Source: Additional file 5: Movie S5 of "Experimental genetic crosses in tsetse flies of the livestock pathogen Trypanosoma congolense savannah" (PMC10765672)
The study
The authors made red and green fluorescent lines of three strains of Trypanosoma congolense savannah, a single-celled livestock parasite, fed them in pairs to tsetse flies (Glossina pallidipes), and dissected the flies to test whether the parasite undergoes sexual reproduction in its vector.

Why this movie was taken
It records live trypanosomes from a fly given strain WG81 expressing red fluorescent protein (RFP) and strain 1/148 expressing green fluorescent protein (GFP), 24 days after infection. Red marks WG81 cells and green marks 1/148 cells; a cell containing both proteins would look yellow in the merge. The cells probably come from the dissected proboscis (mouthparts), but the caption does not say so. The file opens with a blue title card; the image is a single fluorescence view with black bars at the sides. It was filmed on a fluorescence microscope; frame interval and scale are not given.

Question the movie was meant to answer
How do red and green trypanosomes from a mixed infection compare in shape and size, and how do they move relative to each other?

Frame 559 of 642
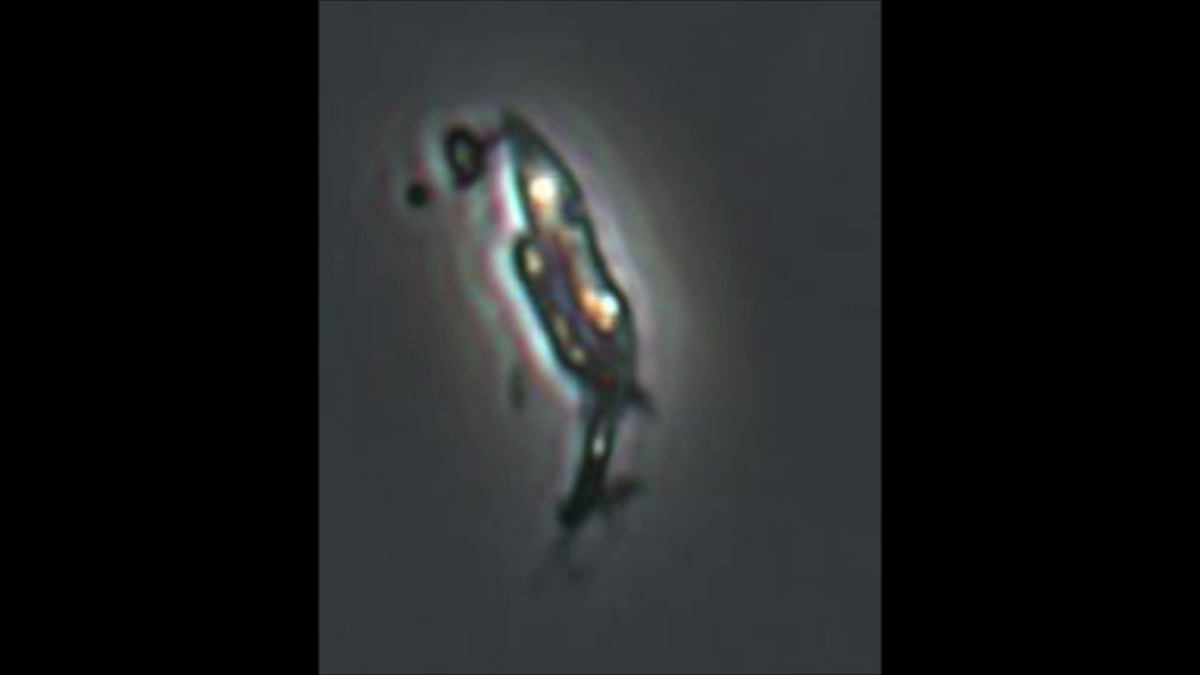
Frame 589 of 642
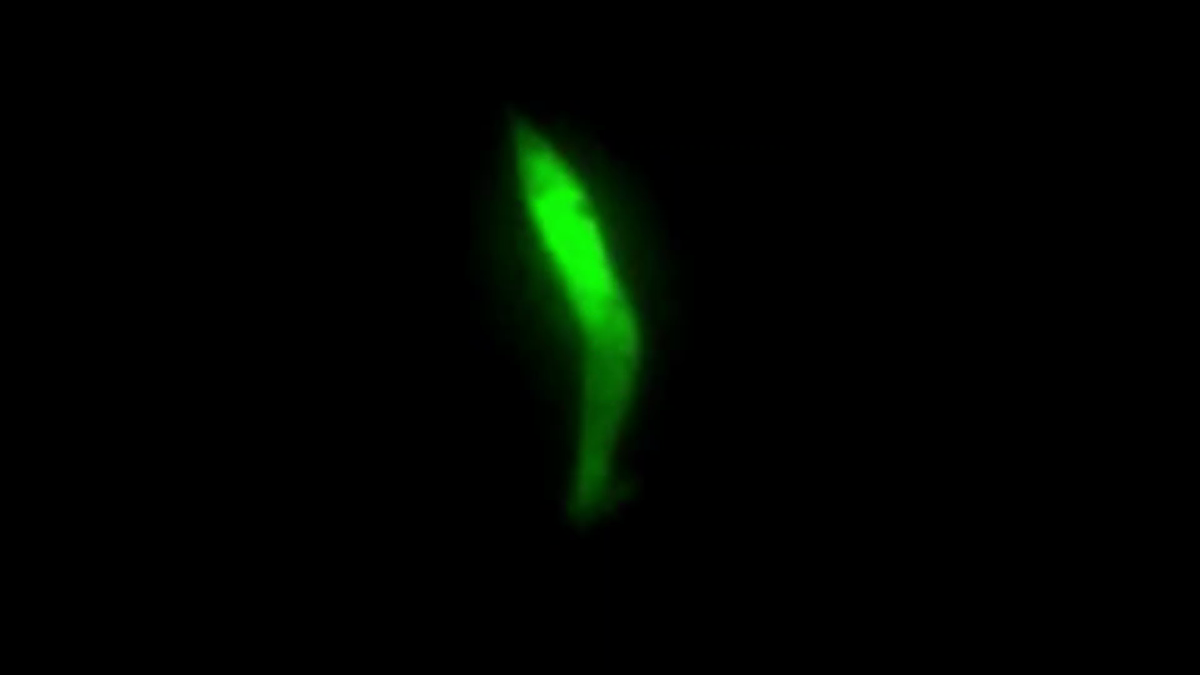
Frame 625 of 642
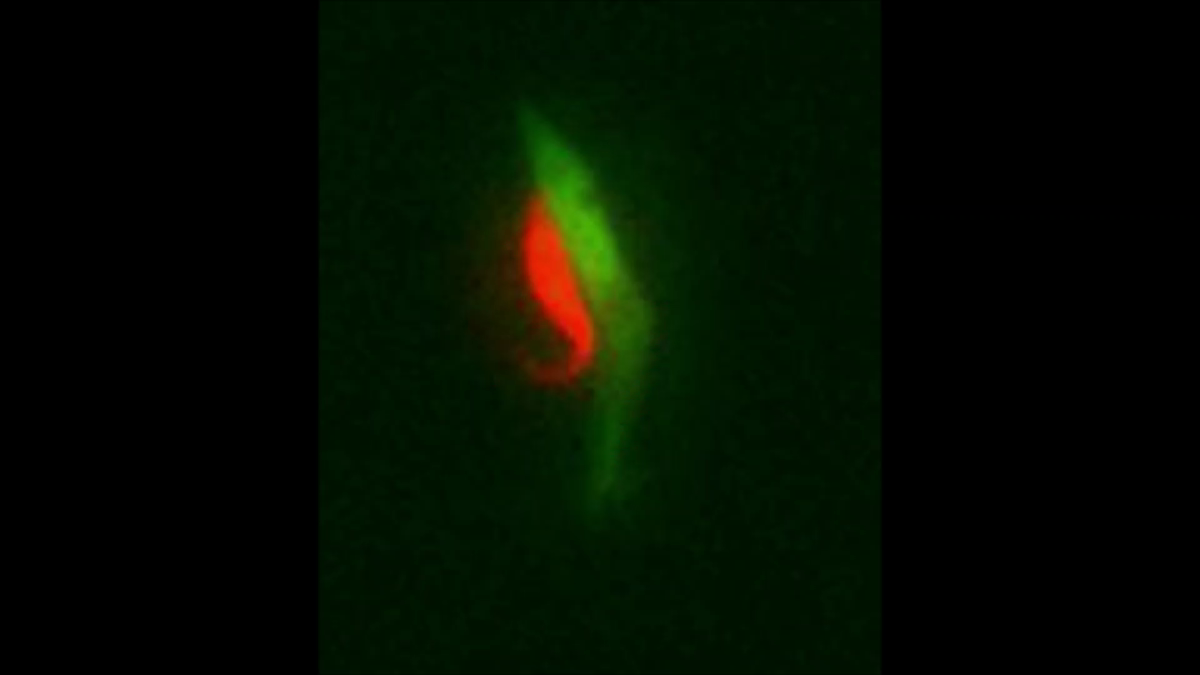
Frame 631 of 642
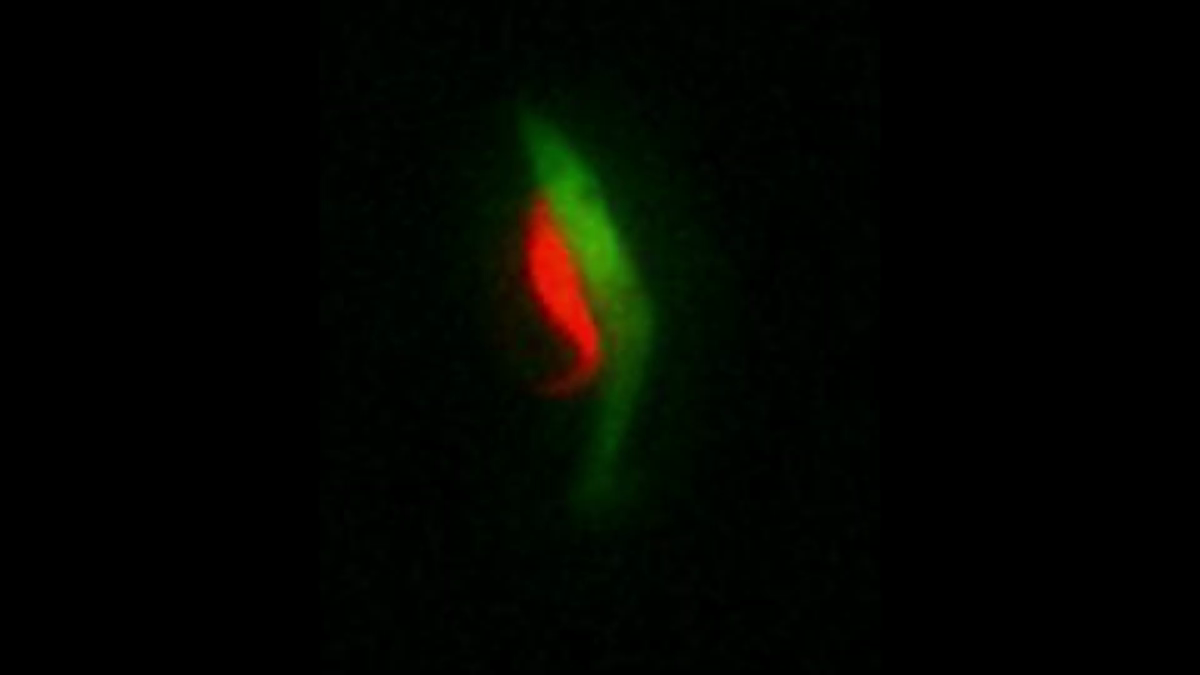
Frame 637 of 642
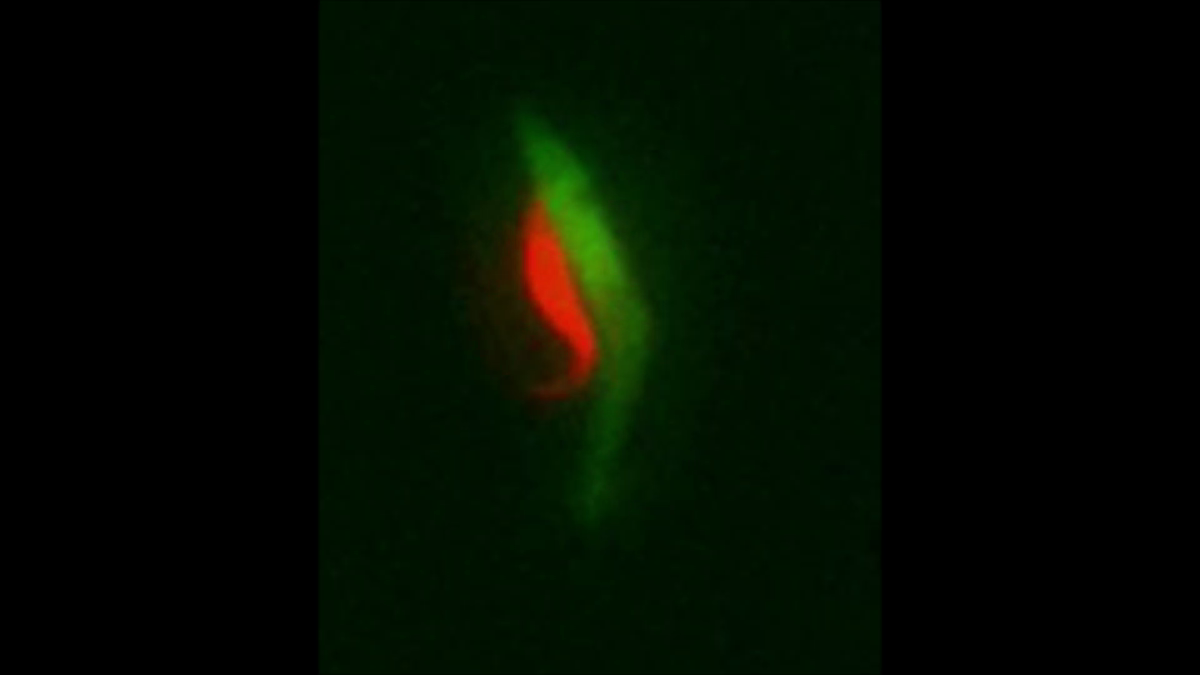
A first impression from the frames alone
The clump holding 1/148 seems to carry GFP, so it may belong to the cell rather than be foreign debris. Seen: in both GFP images the end of the 1/148 extension is not a plain taper. A faint side prong leaves it, in about the place and direction of the clump's dark lateral arm in the phase images (e.g. 139, 403, 565). At 601 the end also brightens just there. The notes treat the clump as debris that snags the flagellum. Known: T. congolense epimastigotes attach by an expanded flagellum with adhesive plaques. Inference: the clump could include 1/148's own material (an attachment expansion, a folded anterior end, membrane shed from the cell, or the remains of another GFP cell). If so, the 'tether' is biology and 1/148 may be an attached stage. Scattered cell light or autofluorescence could give the same prong.

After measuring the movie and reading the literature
Parasite's anchoring clump glows faintly green
In one filmed pair of trypanosomes, the dark clump at the front end of the green-labelled cell gives off faint green light from its own position, so it may be partly made of the parasite, although scattered light or glowing fly debris cannot be ruled out.

Trypanosoma congolense lives in the tsetse mouthparts stuck down by its flagellum. In Movie S5 the anterior of the green 1/148 cell ends at a dark clump, and the first reader noticed that the clump seems to glow green. The test that would settle why, a plaque marker or raw simultaneous channels, is not possible here, and the one scatter control available counts partly against a parasite origin.

The glow itself is there in 3 of 3 independent GFP stills of this one cell. It rises to 27-49 grey levels above shoulders of 1-27 and lies within about 3 px of the clump's lateral arm in phase. The arm is fixed while the extension swings across 23 px, so this is not a flagellum caught in mid-stroke. In the three merges it is only a small excess. The brighter end in frame 601 tells less: the bright spot moves between stills, and phase shows the tip curling end-on there.

Whether the clump carries GFP is not shown. In favour, the arm has about the extension's red-to-green ratio in the merges, is black in 3 of 3 RFP stills, and 14 dark blobs in Movie S4 show no discrete green. Against, the refractile red cell beside the body raises the green halo by about 0.12 of body brightness, matching the arm's excess in one of three stills. The clump core is redder than the extension in 3 of 3 merges and has a red speck in 2 of 3 RFP stills, as fly autofluorescence (Fig. 1C) might give. I put GFP-bearing parasite material at about 55%, scatter and autofluorescence at about 20% each; a mixed clump is possible.

A thin filament beats beyond the clump in 47 of 82 phase stills. If it is the 1/148 flagellum, which is inferred, the clump holds the flagellum short of its tip. That is how attached T. congolense is described: attachment begins at the tip and moves to mid-flagellum, freeing the tip (PMC5957336).

The source paper does not discuss this clump. Its Fig. 6A shows two cells joined at their anterior ends "by debris", mostly unlit, and its text proposes recent detachment from a surface. What remains new is a measured green signal at one clump in one cell. It says nothing about mating.

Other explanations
1. Cell light scattered or refracted by foreign debris (about 20%). For: the red-cell control above (0.23-0.30 of body brightness at 20 px, against 0.11-0.17 on the free side); would also give the cell's own colour. Against: that gain is a smooth shoulder, while the arm is a bump along y in 3 of 3 stills and its excess is about 0.26-0.31 in 593.
2. Autofluorescent proboscis debris (about 22%). For: intense green and red proboscis autofluorescence (Fig. 1C); core redder than the extension in 3 of 3 merges; red speck in 2 of 3 RFP stills. Against: the arm itself is 0 in 3 of 3 RFP stills and not redder than the extension in the merges. Weak, because red is clipped and exposures are unknown. A mixed clump, part parasite and part debris, fits the core as well.
3. Remains of another GFP cell: inside the 55%, not separable.
4. A flagellum caught sweeping sideways: below 5%; green position is fixed in 3 stills and the phase arm is static.
5. Compression or splice artefact: below 3%.

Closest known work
Nearest: PMC10765672 (source, opened), Fig. 6A: anterior ends joined by debris, detachment from a surface proposed. Left as new: a measured green signal at the arm of one such clump, in one cell.
PMC5957336 (opened): T. congolense, including strain 1/148, attaches first by the flagellar tip, then by mid-flagellum, freeing the anterior tip; detergent-resistant bond. Differs: cells on glass, no detached clump, no cytosolic GFP in it.
PMC10919850 (passages read): T. congolense attachment by a flagellar plaque, regulator TcREG9.1; the passages read mention no clump.
PMC10337175 (passages read): T. simiae attached forms; same limit.
PMC11322530 (passages read): proteins of the Leishmania attachment plaque.
PMC10195081 (abstract only, not opened): Leishmania haptomonad adhesion.

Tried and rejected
End brightening as clump signal: it changes place between stills and matches a tip curl seen in phase. GFP bleed-through as the cause of the red speck: not settled; the much brighter green upper body is near 0 in red at row 170, so simple bleed-through is unlikely. The arm as a swinging flagellum: phase centroid SD about 1 px. The spike at about (660,400) in late phase frames matches the red cell's flagellum in still 619 and is unrelated. The ring particle is an imperfect control: it drifts, and no phase frame is simultaneous with GFP.

